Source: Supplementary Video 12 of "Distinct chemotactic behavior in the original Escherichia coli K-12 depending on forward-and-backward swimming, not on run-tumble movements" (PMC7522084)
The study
The authors compare two E. coli strains, ATCC10798 (one of the original K-12 clones) and W3110 (a K-12 derivative that is wild-type for chemotaxis). They examine swimming, flagellar filaments and motor behaviour in liquid and in structured, gel-like surroundings.

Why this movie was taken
It looks at individual live cells in a structured environment. Fresh liquid culture was placed on a pad of 0.2% semi-solid agarose and covered with a coverslip. Left panel: ATCC10798; right panel: W3110, the reference strain. Imaging is phase contrast on an upright microscope with a 40x objective; there is no fluorescent marker, and flagella are not labelled. The methods give 20 frames per second; the printed clock, apparently in seconds, runs from 0.0 to 19.9 over 400 frames. Scale bar (white, top left) 50 µm.

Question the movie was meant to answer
How do individual cells of each strain behave on the agarose pad over time, and do the two strains differ?

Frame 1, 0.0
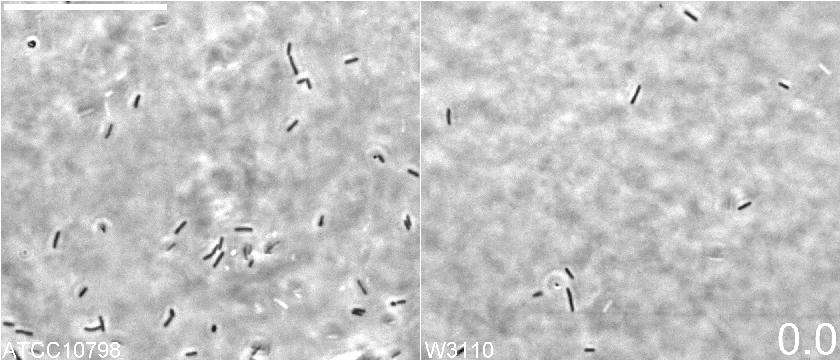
Each dark rod is a single *E. coli* cell, or a pair still joined before separation, seen by phase contrast because its cytoplasm is denser than the surrounding medium. From other work, such a cell carries several helical flagella, each turned by a rotary motor driven by inward proton flow. When the motors turn counterclockwise, the filaments bundle and push the cell forward. When CheY-P, the chemotaxis signal, binds a motor and switches it to clockwise, filaments leave the bundle and the cell tumbles. In a gel, tumbling also frees a cell whose run has ended in a dead-end pore, so both thrust and reversals matter. The 0.2% agarose pad, probably the source of the mottled background, tests this in both strains.

At time zero, ATCC10798 cells are numerous and partly gathered in a loose cluster, while W3110 cells are sparse and mostly separate. Both strains have intact rods a few micrometres long, pointing in many directions, with paler cells above or below the focal plane, so cells occupy more than one depth. The density difference could simply reflect loading or the chosen field. Flagella are invisible and one frame cannot separate swimming cells from trapped ones; displacement over the coming seconds must show that.

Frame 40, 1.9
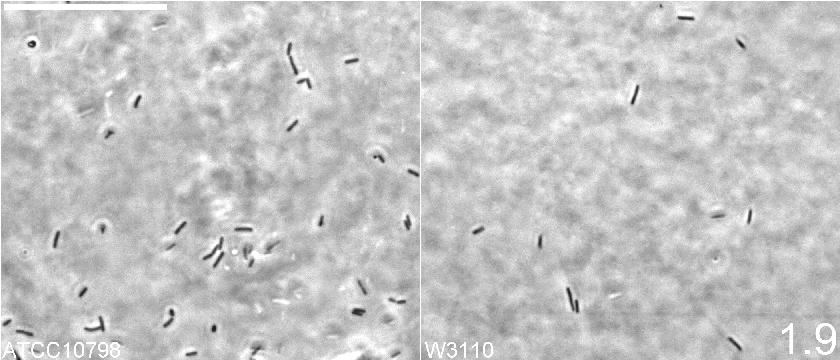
W3110 cells are swimming and reorienting, while ATCC10798 cells almost all stay where they were. One W3110 cell near the lower left runs about 33 µm in 1.3 s, then stops and swings to a new angle, as expected when motors switch and the bundle loosens. A cell at upper left runs 6-8 µm, halts, and within about 0.15 s heads back out with its former trailing pole in front. The cell above the long rod leaves, pauses while turning through several angles, then moves off again, and another near the upper right holds still for about a second before departing. These stop-turn-go sequences suggest that reversals free cells from pores, though a direct push by the gel could also turn them. A cell first seen nearly end-on slides alongside a stationary long rod and stays beside it for now.

In ATCC10798, a few cells pivot or rock in place without travelling. One rod bends at its middle at about 0.4 and soon lies folded as two short bodies side by side, probably daughters still joined at the septum; a touching pair near the bottom swings apart and back. Their motors may therefore be turning, although tethering with passive wobble would look similar. Trapping, adhesion and weak thrust all remain possible explanations.

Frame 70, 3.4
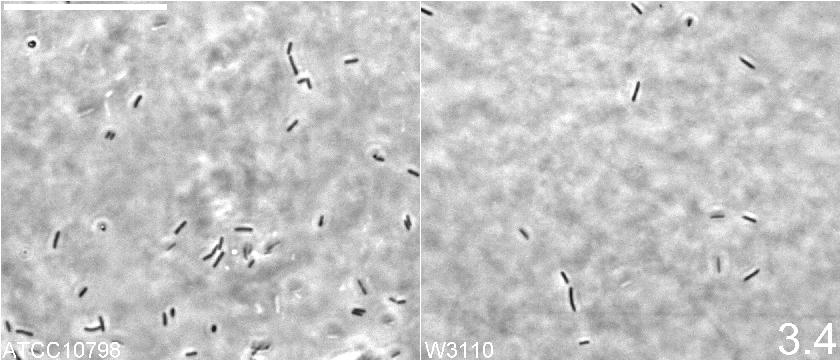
W3110 cells keep cycling between runs and turns. One swims straight out at the left edge, covering about 15 µm in half a second. Another near the lower right swings through a wide angle, runs, turns again and leaves on a new heading. The cell above the long rod advances, flips and heads back within about a second, probably because motor switching reset its bundle. The cell beside the long rod pivots against it for about a second, then reaches the rod's far end, so a held-up cell was still working. Near the upper right, a swimmer runs into a longer rod that had been held there. They overlap at about 2.4; the longer rod then swings through roughly a right angle and runs off, while the arrival stays behind and tips end-on. Contact or flow may have set off that turn, but a spontaneous motor switch fits too.

Other W3110 cells stay put, and one swings through a large angle without travelling, so this strain also gets caught.

ATCC10798 still shows almost no net travel, though a few cells change angle. Near the bottom, the touching pair opens abruptly again into two parallel rods and stays open. A joined pair parting or folding, or overlapping cells shifting, could explain this; growth is too slow.

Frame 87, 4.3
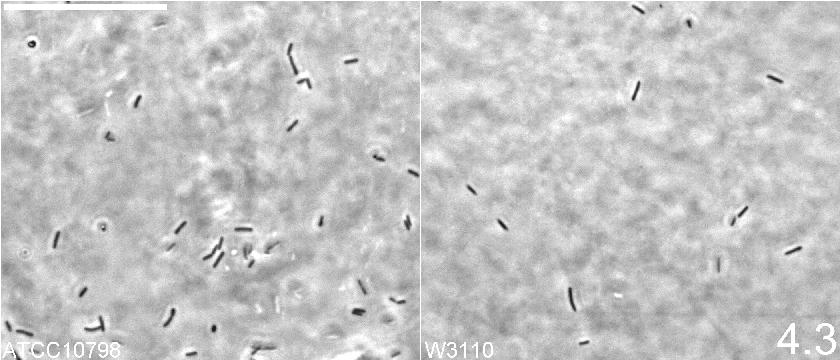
W3110 cells are now showing sustained runs. The cell that had worked its way to the end of the long rod swims off, covering about 25 µm in 0.9 s, and a neighbour travels about 20 µm on a nearly parallel heading. Speeds of 20-30 µm/s are typical of a bundled, counterclockwise run in liquid, so these cells probably have an open fluid path. Drift alone is unlikely, because a cell near the upper right advances about 9 µm in the opposite direction and one at lower right about 13 µm on a third heading. The cell at the top left corner swings around before leaving, and two cells at right reorient until they lie almost end to end, through motor switching or contact.

ATCC10798 still shows no clear net travel. Its two parallel rods near the bottom close back into one curved shape within about 0.3 s, so the opening was not a lasting separation; a hinged pair or two touching cells shifting fits better. The folded pair higher up also changes shape in place. Motor-driven motion is possible, but it produces no escape.

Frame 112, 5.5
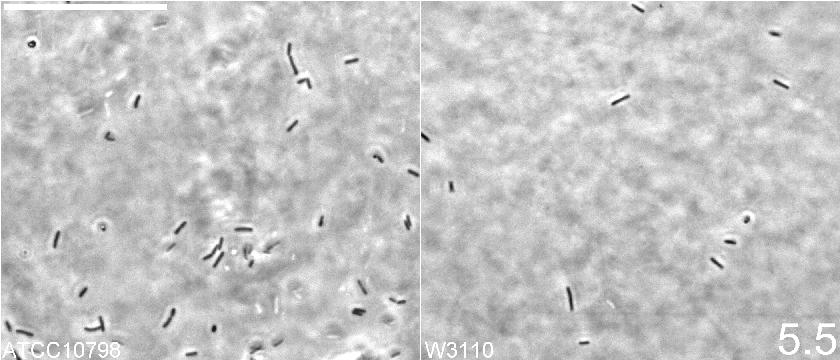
W3110 cells are switching between runs, pauses and turns within fractions of a second. The two cells running in parallel keep going toward the upper left at 25-30 µm/s until the leader doubles back and they meet. One then swims out of view while the other turns and slows; overlap hides which is which, so contact or a motor reversal could explain the turn. A cell held nearly end-on near the top tips flat and runs about 25 µm in roughly 0.7 s, so its immobility was not a lack of thrust.

The nearly end-to-end pair at right was a passing arrangement: the upper cell leaves, swings through wide angles and tips on end, while the lower pivots nearby. A defocused neighbour turns and comes into focus, showing movement in depth. Two W3110 cells near the bottom stay held.

ATCC10798 cells still make no clear net runs. The touching pair near the bottom stays closed, but beside the debris at the bottom edge a slightly defocused rod begins to come away from the dark body it lay against at about 5.4. A cell near the right edge bends or shifts slightly; local motion persists without escape.

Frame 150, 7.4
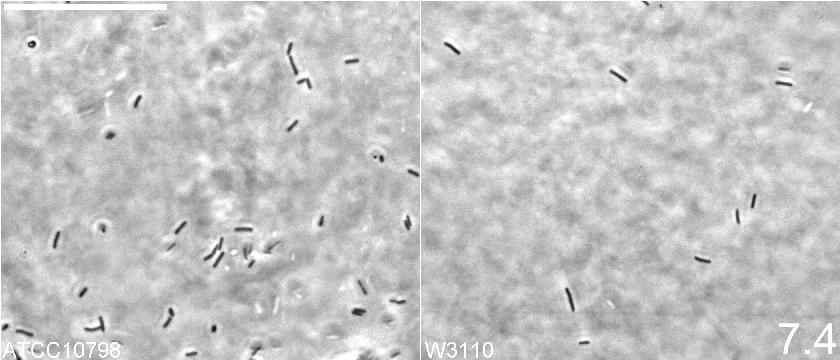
W3110 cells are now mostly reorienting, with brief runs in between. The cell at top centre advances about 13 µm while swinging through wide angles, then partly backtracks. A neighbour of the end-on cell at right turns almost continuously with little travel, as expected if its motors switch often or the gel blocks its runs. The end-on cell tips flat around clock 6.5, so it too was only temporarily held. The third cell there moves a few micrometres one way, then backs past its start with its body axis little changed, and pauses. A cell entering at top left hesitates, runs at nearly 30 µm/s for about 0.3 s, and stops again, so held cells can regain full thrust quickly. Others swim out of view, while one rises into focus beside a slowly pivoting cell.

ATCC10798 cells still make no sustained runs, but one shows more than wobble: the rod that came away from the debris near the bottom sweeps through an arc up to about 5 µm from where it lay, swings again, and blurs out of focus by about 7.3. It moves at only a few micrometres per second, so working motors with poor thrust, or a flexible tether, would both fit. Elsewhere, two joined or touching rods near the top change angle at their junction, and a few others bend or tip in place.

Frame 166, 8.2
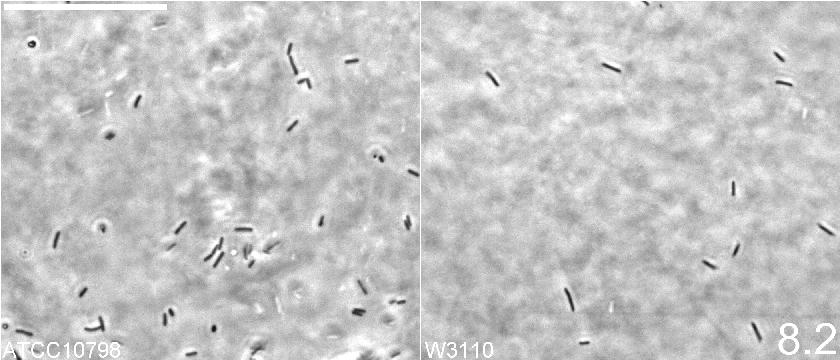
W3110 cells keep pausing, turning and regaining thrust, and here two of them meet without getting stuck. The pair at right converges until their poles touch or overlap, at about clock 7.6. They then separate to about 18 µm within 0.6 s, while the lower one keeps swinging. Their overlap hides which cell went which way, so a reversal, a glancing collision or simple passing could each explain it.

The cell that had stopped at top left runs again, at about 25 µm/s, then slows to about half that while its body wags, perhaps from bundle loosening or gel drag. The top-centre cell rocks almost in place before a short jump. The defocused cell above the held rod tips end-on, then flattens into focus, again showing motion in depth. Two cells enter from the edges, one turning sharply.

ATCC10798 cells still make no net runs. The curved shape near the bottom opens into two once more, and a corner cell fades as if tipping, so movement remains local.

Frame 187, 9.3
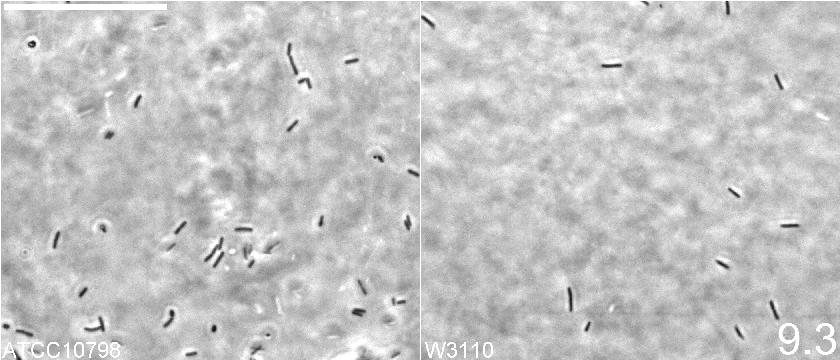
Two W3110 cells now reverse outright, backing along their tracks without turning around. At top left, the wagging cell stops at about clock 8.25 and within about 0.1 s heads back the way it came, covering some 25 µm at about 25 µm/s with its body axis hardly changed. At right, a third cell runs about 12 µm into the space of the pair that had met, stops at about 8.7, waits nearly half a second, then backs 6 µm. In other *E. coli*, cells jammed in a swarm escape the same way, by re-forming the bundle at the other pole, usually with motor switching but sometimes without it (PMC7326100); gel recoil could contribute, but hardly over 25 µm. The lower cell of the pair swings past the third cell and runs off at 30-35 µm/s.

The top-centre cell only pivots. Near the bottom, the small rod held since the early seconds swings upright and shifts a few micrometres, so it was restrained but probably still had working motors; the long rod beside it only changes angle.

ATCC10798 cells still make no clear net runs. The two shapes near the bottom close again, and a defocused cell beside the bottom debris stands up end-on, again movement without escape.

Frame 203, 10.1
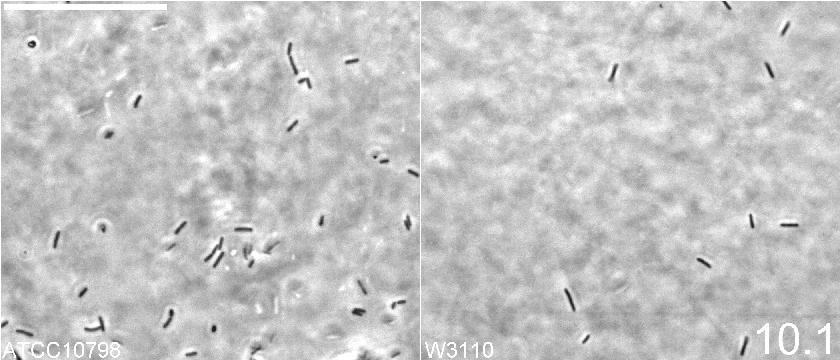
W3110 cells are again mixing short runs with sharp turns, and a cell held for most of the movie works itself partly loose. The small rod beside the held long rod sweeps through about half a turn in roughly 0.6 s, then slides about 4 µm. The continuous sweep followed by displacement strengthens the case that its motors were working all along and that reorientation let thrust find an opening. The lower-right cell swings through a wide angle within about 0.1 s, then travels some 12 µm on its new heading, as expected of a tumble followed by a run. The cell that had reversed covers 6 µm and stalls, while its neighbour wags and slows after about 10 µm. The top-centre cell waits, then pivots abruptly without travelling, and a newcomer enters at nearly 30 µm/s.

ATCC10798 cells still make no clear net runs. One near the right tips flat and shifts about 2 µm beside a small dark body, so local motion persists, but its driver remains unclear.

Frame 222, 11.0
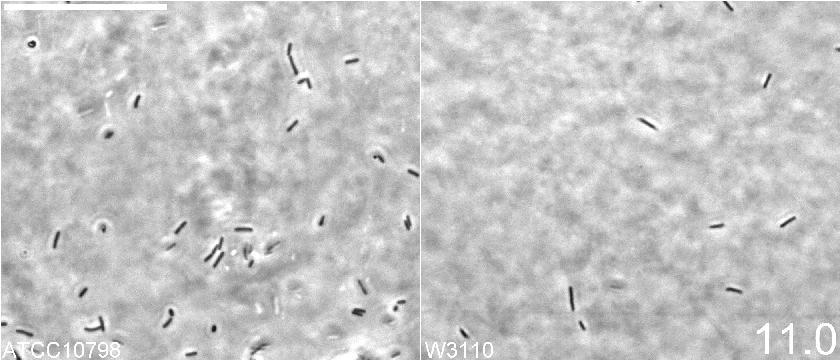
W3110 cells are converting turns into runs. Near the upper right, one cell runs 17 µm in about half a second, nearly meets a neighbour, then stops where the neighbour had been. The neighbour swings sharply and leaves at 25-40 µm/s, slowing toward the edge. Contact or flow from the arriving cell may have set off that turn, but a spontaneous motor switch fits equally well.

The top-centre cell, which had only been pivoting, creeps forward after one more sharp turn, then covers about 7 µm in the last 0.15 s or so, as if its bundle had re-formed in an open path. At middle right, another turns about 90° over half a second before travelling 10 µm, while its horizontal partner is held until it finally tilts. The cell that had backed up and stalled at right now runs forward again, about 14 µm down nearly the same track, then swings and starts back. Shuttling along one line suggests a gel channel that it can leave only by reversing or turning, though the channel itself is not visible. The small rod by the long rod keeps pivoting and shifts a few micrometres.

ATCC10798 cells still make no net runs; the one near the right tips toward end-on and partly flattens again, moving without escape.

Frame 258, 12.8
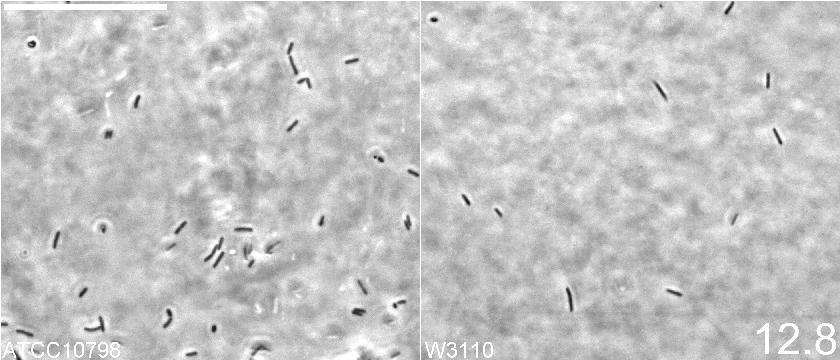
W3110's small rod, held beside the long rod since the early seconds, finally escapes. It appears to swim up the long rod's flank, passing over or against it, then runs clear at 24-28 µm/s, about 40 µm net in 1.8 s. The long rod barely moves, so drift is unlikely; the small cell kept strong thrust and needed only an open route.

Other W3110 cells show both capture and exit. The middle-right cell turns, runs about 27 µm, then halts abruptly below a nearly stationary neighbour, consistent with a blocked pore. Its former horizontal partner slides 4 µm one way, waits over half a second, then backs about 10 µm without turning around, another probable reversal, and tips out of focus. The top-centre cell stalls, swings through roughly a right angle and slowly advances. A newcomer runs nearly 40 µm before slowing.

ATCC10798 cells still make no net runs; the joined or touching rods near the top flex slightly at their junction.

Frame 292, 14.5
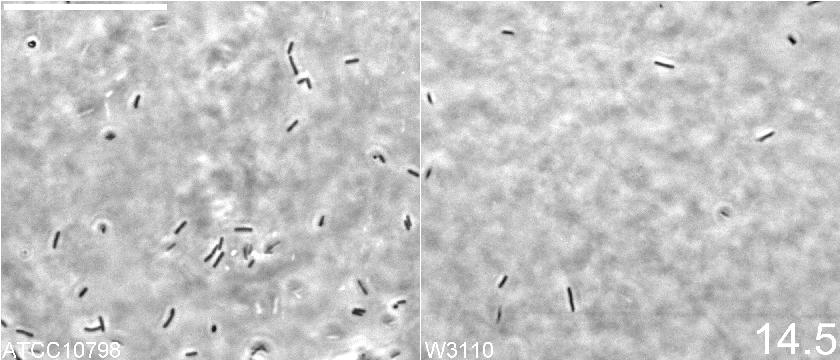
W3110 cells repeatedly turn being held into a run, and several need roughly a second of reorienting first. The nearly end-on cell at top left pivots until about clock 13.7, then covers about 19 µm in 0.8 s. A cell at the top edge likewise swings through wide angles before leaving at about 30 µm/s. The cell that had halted at middle right stays locked at one angle until 14.0, then swings widely and shifts about 3 µm, as expected if a motor switch redirects thrust in a blocked pore. The neighbour above it turns, then jumps about 9 µm in 0.25 s, while the top-centre cell advances 6-7 µm and stalls again.

At lower left, two cells pass closely and run in opposite directions at about 25 µm/s, again ruling out bulk drift; their identities are ambiguous at the crossing.

ATCC10798 cells still make no net runs. The curved shape near the bottom straightens and an end-on cell changes profile in place, so flexing or rotation still yields no escape.

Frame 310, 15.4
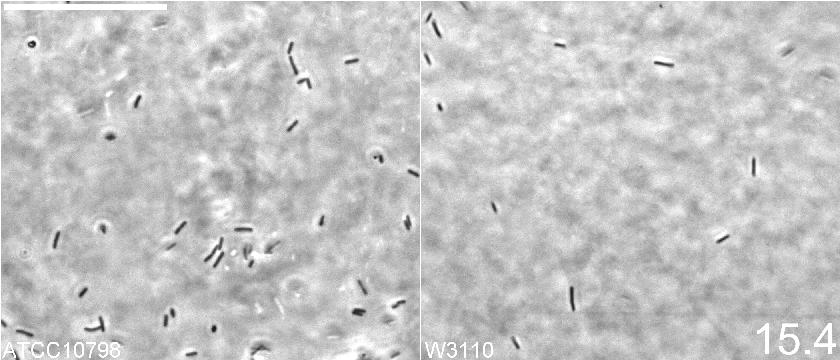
W3110 cells are turning halts into new headings. The rod at right runs about 9 µm in 0.3 s, stops at about clock 14.8, then swings through more than a right angle and moves some 7 µm in its new direction. This stop-turn-run sequence suggests motor switching redirected its thrust, though gel contact could help turn it. The defocused cell below it pivots for about 0.6 s before coming into focus and advancing a few micrometres, so it too was moving in depth. The top-centre runner covers about 12 µm, then slows almost to a halt.

At lower left, two cells overlap at about 14.7. One then leaves at about 35 µm/s, which its earlier approach would match if they simply passed; the other moves off the opposite way and swings. More cells swim in at top left, while the long rod stays held.

ATCC10798 cells still make no clear net runs. The curved shape near the bottom abruptly opens into two rods again, movement without escape.

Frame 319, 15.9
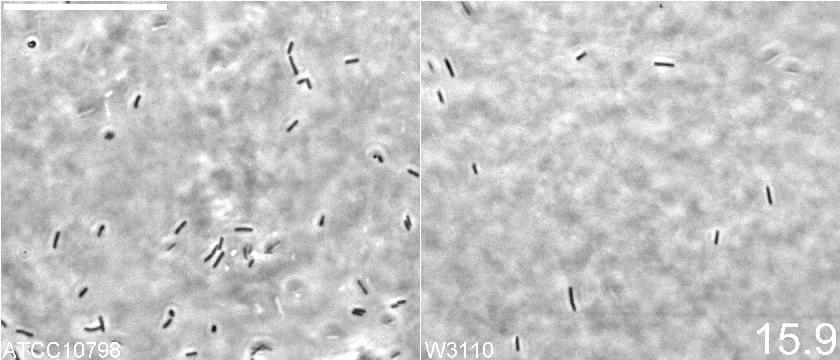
W3110 cells are again dividing their time between steady runs and turns in place. Near the top left, a long rod swims inward at about 25 µm/s, while the cell at mid-left heads the opposite way at a similar speed, so each is driven by its own bundle. Beside the long rod, a tilted cell that had been nearly end-on backs up as a neighbour advances. They overlap at about clock 15.7, then separate, one fading out of focus; simple passing at different depths or a reversal fits, since their identities are lost at the overlap.

The top-centre cell covers about 7 µm, stalls at about 15.7 and abruptly takes a new angle, as expected of a motor switch. The lower-right cell swings close to upright almost in place, while the rod above it runs about 10 µm.

ATCC10798 cells still make no net runs. The two rods near the bottom close into one curved shape again, and an end-on cell tips flatter, further local motion without propulsion.

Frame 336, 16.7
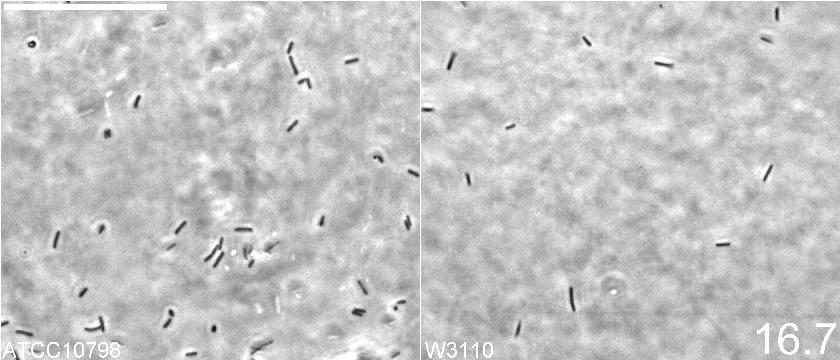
W3110 cells show the run, sharp turn and new run expected of motor switching. The mid-left cell swims upward at about 25 µm/s until clock 16.3, swings through nearly a right angle within about 0.1 s, then runs some 11 µm on its new heading. It turns while passing an oppositely directed neighbour, which holds its course at about 31 µm/s. A visible gap between them favours a spontaneous switch, though flow from the neighbour could contribute.

The long rod at top left instead rotates steadily through about 140° in 0.8 s, almost in place. At right, a rod moves about 3 µm down, then backs up nearly 10 µm without turning around, another probable reversal. The lower-right cell waits, then swings to horizontal from about 16.4. The top-centre cell creeps 5 µm while rocking, and two defocused cells at upper right come into focus, one leaving upward.

ATCC10798 cells make no net runs. The pair near the bottom keeps its shape; the curved cell beside the bottom debris straightens instead, and an out-of-focus rod above it swings, both without escape.

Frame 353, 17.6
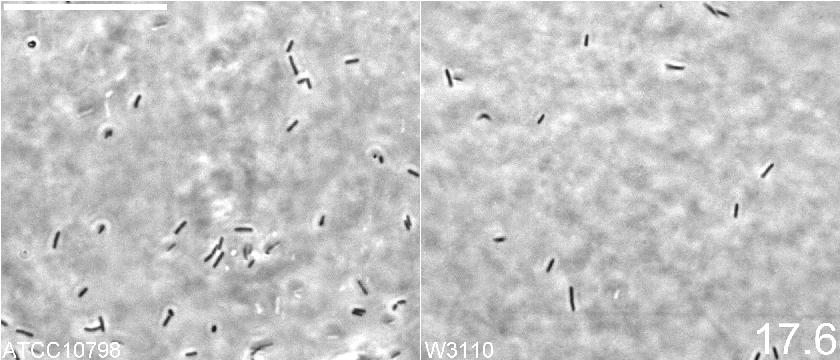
W3110 cells show again that being held by one end need not mean losing thrust. The long rod at top left keeps turning, through roughly 200° in 0.9 s, and its midpoint follows an arc as if one pole were the hinge. This resembles a tethered cell spun by its motors, although tight circling against the gel would look similar. A defocused neighbour swims in and halts beside it.

The lower-right cell swings from horizontal to upright over about 0.5 s, then runs roughly 9 µm, a turn converted to thrust. At lower left, two cells run in opposite directions at about 25 µm/s; one swings to horizontal at the end. A newcomer at left covers 17 µm, then stalls and tips, while another runs 8 µm and pivots. The small top-centre rod rocks in place, and the right-hand rod that backed up now stays held.

ATCC10798 cells make no net runs; a bottom shape straightens and one near the right tips locally.

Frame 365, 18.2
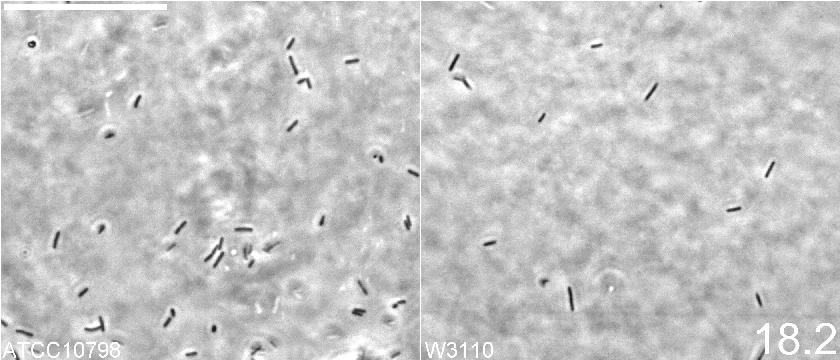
W3110 cells spend most of this interval reorienting rather than travelling, as expected when motors switch often or confined cells cannot keep a stable bundle. The newcomer that had stalled and tipped pivots until about clock 18.0, then covers about 8 µm in 0.2 s, reaching the defocused cell beside the long rod at top left. That rod still turns near the same spot, through about 135°, with a brief slowdown near 17.8-17.9. The uneven turning fits either a tethered cell or one pressing against the gel.

At lower left, one cell tips end-on, stands upright and flattens again with little displacement; its neighbour swings, then tips end-on beside the held long rod. The lower-right cell swings from upright to nearly horizontal almost in place. A rod near the upper right wags widely, then advances slowly on one heading. A newcomer at lower right instead runs about 15 µm, while the small top-centre rod stays held.

ATCC10798 cells make no net runs; one bottom shape opens slightly and an end-on cell tips in place.

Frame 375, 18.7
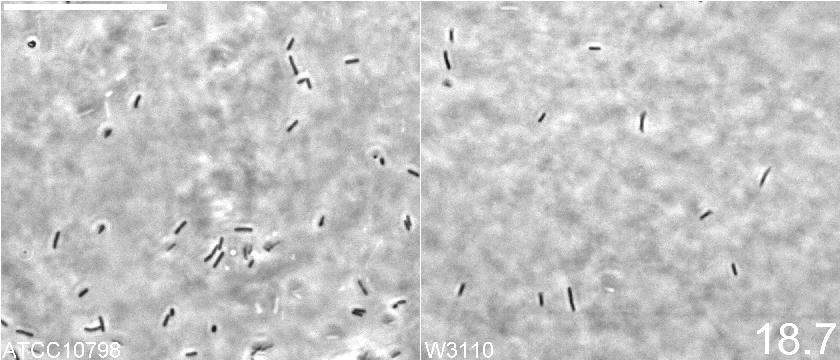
W3110 cells are again converting turns into runs. The lower-left cell swings from near-horizontal to a steep angle within about 0.1 s, then holds that course for roughly 17 µm at 30 µm/s or more, as expected if a brief motor switch disrupts the bundle and it quickly re-forms. At top left, the newcomer leaves the defocused cell and swims about 13 µm along the long rod's flank. The long rod turns only about 40°, then nearly stops and wavers; its motors may have paused, or contact with the passing cell or gel may have braked it.

At right, the near-horizontal cell waits until about clock 18.35 before covering 8 µm, while the lower-right cell runs about 12 µm and slows. The wagging rod near the upper right advances 8 µm, pauses, then edges on. Beside the held long rod, the end-on cell flattens and stands upright, showing reorientation without escape.

ATCC10798 cells make no net runs; one end-on cell merely tips in place.

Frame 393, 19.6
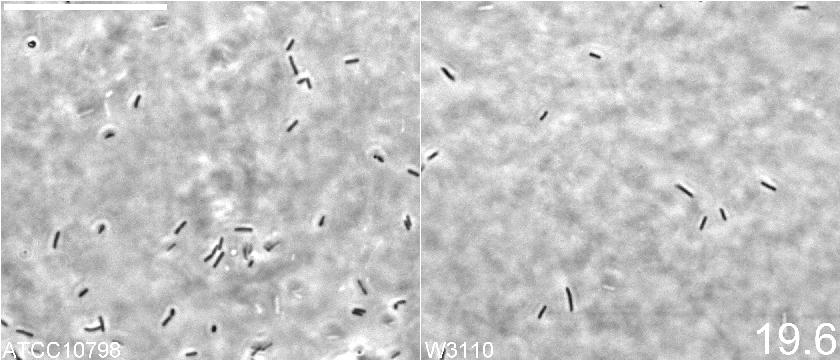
W3110 cells are still swimming, turning and being held as the movie nears its end. The rod near the upper right, which had been wagging, steadies into a curving run of about 25 µm in 0.9 s, slowing briefly as its heading changes. The defocused cell at top left comes into focus and swims out to the left edge at about 35 µm/s, so it was not stuck. The long rod it leaves resumes turning, through roughly 210°, then slows. Its earlier near-stop was therefore a pause, consistent with a tethered cell or one pivoting against gel.

At right, one cell swings widely almost in place. The lower-right cell slows, bursts to about 35 µm/s, then slows beside a held neighbour, which turns as it arrives; flow or a spontaneous motor switch could explain that turn.

ATCC10798 cells still only tip or flex locally. Over nearly 20 s, W3110 repeatedly regains thrust while ATCC10798 shows no clear runs, though adhesion, trapping and weak motor output remain unseparated.

